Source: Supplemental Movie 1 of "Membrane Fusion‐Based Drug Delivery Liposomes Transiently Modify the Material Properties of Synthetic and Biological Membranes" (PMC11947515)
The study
The authors mix small, positively charged liposomes with giant unilamellar vesicles (GUVs, cell-free model membranes) or living HEK cells, and test how charge, helper lipids and dose affect fusion, cargo delivery and the acceptor membrane.

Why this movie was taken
It belongs to the GUV experiments on membrane integrity. GUVs of DOPC:PS:Chol:DOPE (1:1:1:1) carry 0.5 mol% Bodipy C16, a green lipid probe that marks the GUV membrane. They were incubated with 20 µM (lipid) liposomes of MVL5:DOPC:DOPE (2.5:47.5:50); MVL5 is a multivalent cationic lipid. Single panel, green channel only; liposomes are not shown in a separate colour. The printed clock is time from the onset of observation, 1.220 to 3.538 s in the usable frames. No scale bar; pixel size not stated.

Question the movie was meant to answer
What happens, if anything, to the shape and integrity of a GUV exposed to these liposomes, and how quickly?

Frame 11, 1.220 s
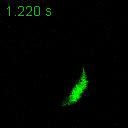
The giant vesicle has just burst, and the bent spindle is its collapsed membrane. For the first 0.98 s the GUV was an intact sphere: Bodipy C16 marked a thin, smooth ring around a dark lumen, and the radius stayed constant to within about 0.2%, so the bilayer looked taut and was not measurably swelling. By 1.098 s one hole had removed about a third of the circumference, and its two edges had thickened to roughly four times the probe signal of the wall. The section kept its total signal, so the missing wall was probably swept into those edges rather than shed. At 1.220 s, less than 0.25 s after the last intact view, lumen and wall are gone. A dense body lies away from the hole with its hollow flank facing it, and its two tips are probably the last of the pore edges. Nothing is left to enclose the lumen, so its contents must have been released.

A pore in a relaxed bilayer normally closes because edge tension pulls its rim shut. In other work, anionic lipids lower that tension, and charged GUVs opened by electric pulses or detergent burst by continuous pore growth, with membrane turning into buds and tubes from the rim within a few hundred milliseconds [PMC8188222]. PS could predispose this GUV in the same way. Adhering or fusing MVL5 liposomes may have raised tension or made the two leaflets unequal, but they are unseen, so the trigger is inferred from the experiment's design.

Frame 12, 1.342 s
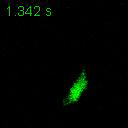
The collapsed membrane is drawing in its pointed ends and becoming more compact. Within 0.12 s both tips shorten, cutting the length by about 5%, while the concave flank that faced the hole fills out and the bent spindle straightens. These tips are probably what remains of the pore edges. With the lumen gone there is no pressure to hold the bilayer out, so edge and bending energy can pull sharp, strongly curved membrane into the body against only viscous drag, which is easily done in a tenth of a second at micrometre scale.

The lower tip now shows a faint outline around a dimmer centre, possibly a small loop or tube of membrane left by the retracting edge, though it is close to the noise. The probe signal stays gathered in one body, so the burst vesicle is condensing into a single remnant rather than scattering into fragments.

This step is already slower than the burst itself, which swept the wall across much of the vesicle's diameter in a similar time. Most of the stored energy has probably been spent, and what follows is relaxation of the remnant; the liposomes' part in either stage remains inferred.

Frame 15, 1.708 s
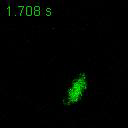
The burst membrane keeps compacting, but mainly from one end and at a falling pace. The upper tip pulls in most of its distance in the first 0.12 s and then barely moves, leaving a shorter, stouter body about 10% shorter than at the start of the interval. The lower tip retreats much less. Slowing fits viscous relaxation: as a tip blunts, the bending and edge forces driving it weaken. The body is still about twice as long as wide. A closed, fluid vesicle could round up as a smooth shell, but a collapsed mass of folds or tubes has to slide its layers past one another, which probably keeps it elongated.

The outline with a dim centre at the lower tip recurs, making it less likely to be noise; it may be a thin fold or tube at the remnant of the pore edge. A faint arc on the upper flank might be another fold, but it appears only now. The body fills with Bodipy-labelled membrane and shows no new ring or lumen, so the GUV is not resealing into a visible smaller vesicle. The labelled material remains one body.

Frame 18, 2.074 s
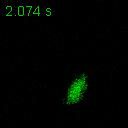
The collapsed membrane has nearly stopped shortening and now widens slightly. Over 0.37 s both ends draw in only a little (about 4% of the length), while the lower half fills out on its left flank and the body becomes a broader, smoother leaf shape. The core loses about 10% of its signal as the body widens. Bleaching is an unlikely reason, because the intact vesicle's ring kept its signal through nearly a second of the same imaging; packed Bodipy-labelled membrane is more probably loosening, spreading, or moving out of the optical section.

The upper end keeps a short, narrow point. In a closed, freely relaxing vesicle such a point should soon disappear, so in this remnant it may be a stiff bundle of folds or tubes from the pore edge, or be held by an attachment.

The lower loop breaks into specks and fades beside the broadening body, so this last piece of the edge is probably being absorbed or is turning out of focus. No lumen reopens: the collapse shows no sign of reversing. The liposomes remain unseen.

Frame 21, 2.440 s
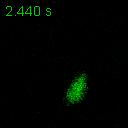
The collapsed membrane goes on widening slowly, about 10% at its middle, while its length stays fixed. Over 0.37 s the lower half broadens and its end turns from a corner into a curve, leaving only a dim trace of the old tip, whose signal falls by about 40%. The upper point stays narrow for most of the interval and keeps its signal, so the two former pore edges are being absorbed at different rates. The core dims by another tenth as the outline grows, which fits a tightly packed mass of membrane loosening, or a remnant shifting so that the focal plane cuts a broader part of it.

The probe still fills the whole outline and is strongest toward the middle, with no bright rim. A resealed, water-filled vesicle should show the reverse, as this GUV did before it burst. The remnant is therefore probably a dense tangle of folds or tubes too fine to resolve; in other work charged GUVs left tubular structures after bursting [PMC8188222]. Bilayers held together by multivalent MVL5 could also pack it, but that is a guess, since no liposome signal is shown.

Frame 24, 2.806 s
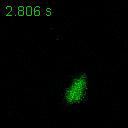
The collapsed membrane slowly loses its upper point while its lower half goes on filling out. Over 0.37 s the point dims by about a fifth, from a continuous taper to a faint, speckled knob, while the probe-rich body ends below it in a broader shoulder; the lower half widens by about a tenth and the whole body shortens by about 5%. Lipid may be passing from the point into the body, as would be expected if the old pore edge is being taken up into the mass. The point could equally be tilting out of focus, since its faint remnant stays in place.

The knob briefly looks like a small ring, but the lower tip also looked ring-like before fading, so both are probably weak residual signal rather than resealed, water-filled pieces of the vesicle.

No lumen opens inside the body and no fragment separates. With the wall gone and the vesicle's contents no longer enclosed, this slow change of form is the remnant settling toward a lower-curvature shape, with no sign of repair.

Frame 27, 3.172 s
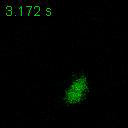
The collapsed membrane has nearly settled: over 0.37 s it keeps its position and lopsided leaf shape, shortens by about 4%, and becomes only slightly rounder, still 1.6 times as long as wide. The upper end looks like a continuous taper rather than a separate knob, yet its signal goes on falling, by more than a third, so the point is still thinning, drawing in or leaving the focal plane.

After the burst and the fast early retraction, this near-standstill suggests that little force remains or that something resists further rounding. A closed fluid vesicle with enough water inside would become a sphere, but this one has lost the closed wall that could hold its water. Entangled tubes, bilayers stuck together, perhaps by multivalent MVL5, or adhesion to the glass could each hold a collapsed mass in an elongated shape, and the frames cannot separate them.

The probe signal still fills one body, with no lumen and no detached fragment. The GUV membrane therefore persists as a compact remnant for about two seconds after the sphere was lost, without visibly resealing.

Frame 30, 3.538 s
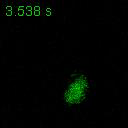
The collapsed membrane has stopped changing. Over 0.37 s the blunt oval keeps its length, its width and its proportions, still about 1.6 times as long as wide, and the total probe signal in the section is steady; the small softening of its corners is within the flicker of the outline. The remnant has therefore either reached a low-energy shape or become stuck in one. Without a lumen there is no enclosed water to set a final sphere, so stacked or entangled membrane, or adhesion, probably fixes the form.

Faint signal beside the upper end is clearest now as a short arc, about twice as strong as before. It may be a dim fold or tube at the edge of the mass, but it stands out only at the end and compression could produce it, so it is not evidence of a reopening lumen or shed membrane.

Across the movie an intact GUV opened one large hole, collapsed in less than 0.25 s, and left a bent spindle that relaxed to a compact oval over about two seconds. Integrity was lost completely and was not regained in view. Whether the MVL5 liposomes caused it cannot be judged from this channel without visible liposomes and an untreated GUV.

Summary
A GUV has no cytoskeleton or repair machinery, so once a pore grows past what edge tension can close, the whole bilayer is lost. Here the Bodipy C16-labelled GUV was an intact, taut sphere with constant radius from 0 to 0.976 s. By 1.098 s one hole had removed about a third of its circumference, and its edges had thickened to about four times the wall's signal, probably because the retracting membrane gathered there. By 1.220 s the lumen was gone and the membrane was a bent spindle on the side away from the hole. The remnant then relaxed: its tips drew in mostly by 1.464 s, it shortened and broadened, and it became an oval about 1.6 times as long as wide by about 3.05 s, after which it barely changed. No bright rim or dark lumen returned. In other work charged GUVs burst this way, by continuous pore growth into tubes, within a few hundred milliseconds [PMC8188222].

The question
The GUV bursts. Loss of integrity is complete and fast: the last intact view and the collapsed body are less than 0.25 s apart, and the opening is caught once between them. Before it the vesicle shows no measurable swelling, shrinkage or shape change, so at this time resolution the failure is sudden. The slower changes from 1.220 to 3.538 s are relaxation of a remnant, and no resealing is visible. The cause is not shown. The authors' caption attributes bursting to liposome fusion, and the oppositely charged lipids make that plausible, but this channel shows no liposomes, the preceding incubation is not recorded, and there is no untreated GUV for comparison.

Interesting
1. The hole's edges thickened while the section kept its total signal, so the membrane seems to have rolled up or tubulated at the rim instead of breaking into pieces. In oxidized GUVs, bursting occurs either with a bright, curling rim or with tubules sprouting from it [PMC11481189]. I am fairly sure of the gathering, not of the form. Imaging at about a millisecond per frame, with super-resolution of the remnant, would separate the two.

2. The pore grew instead of closing. PS may have lowered edge tension, and MVL5 liposomes may have added tension or leaflet asymmetry. Confidence is low for which matters. Measuring pore edge tension and burst frequency while varying PS, MVL5 charge and dose, with labelled liposomes and a liposome-free control, would test it.

3. After the collapse the labelled outline grew by about 13 to 18% while its core lost over a third of its signal. The intact ring did not fade over nearly a second of imaging, so bleaching is unlikely; loosening or movement out of focus is more probable. Confidence is moderate for the change and low for the mechanism. A z-stack of total signal would test whether label is conserved, and photobleaching recovery would show whether the remnant is still continuous fluid membrane.

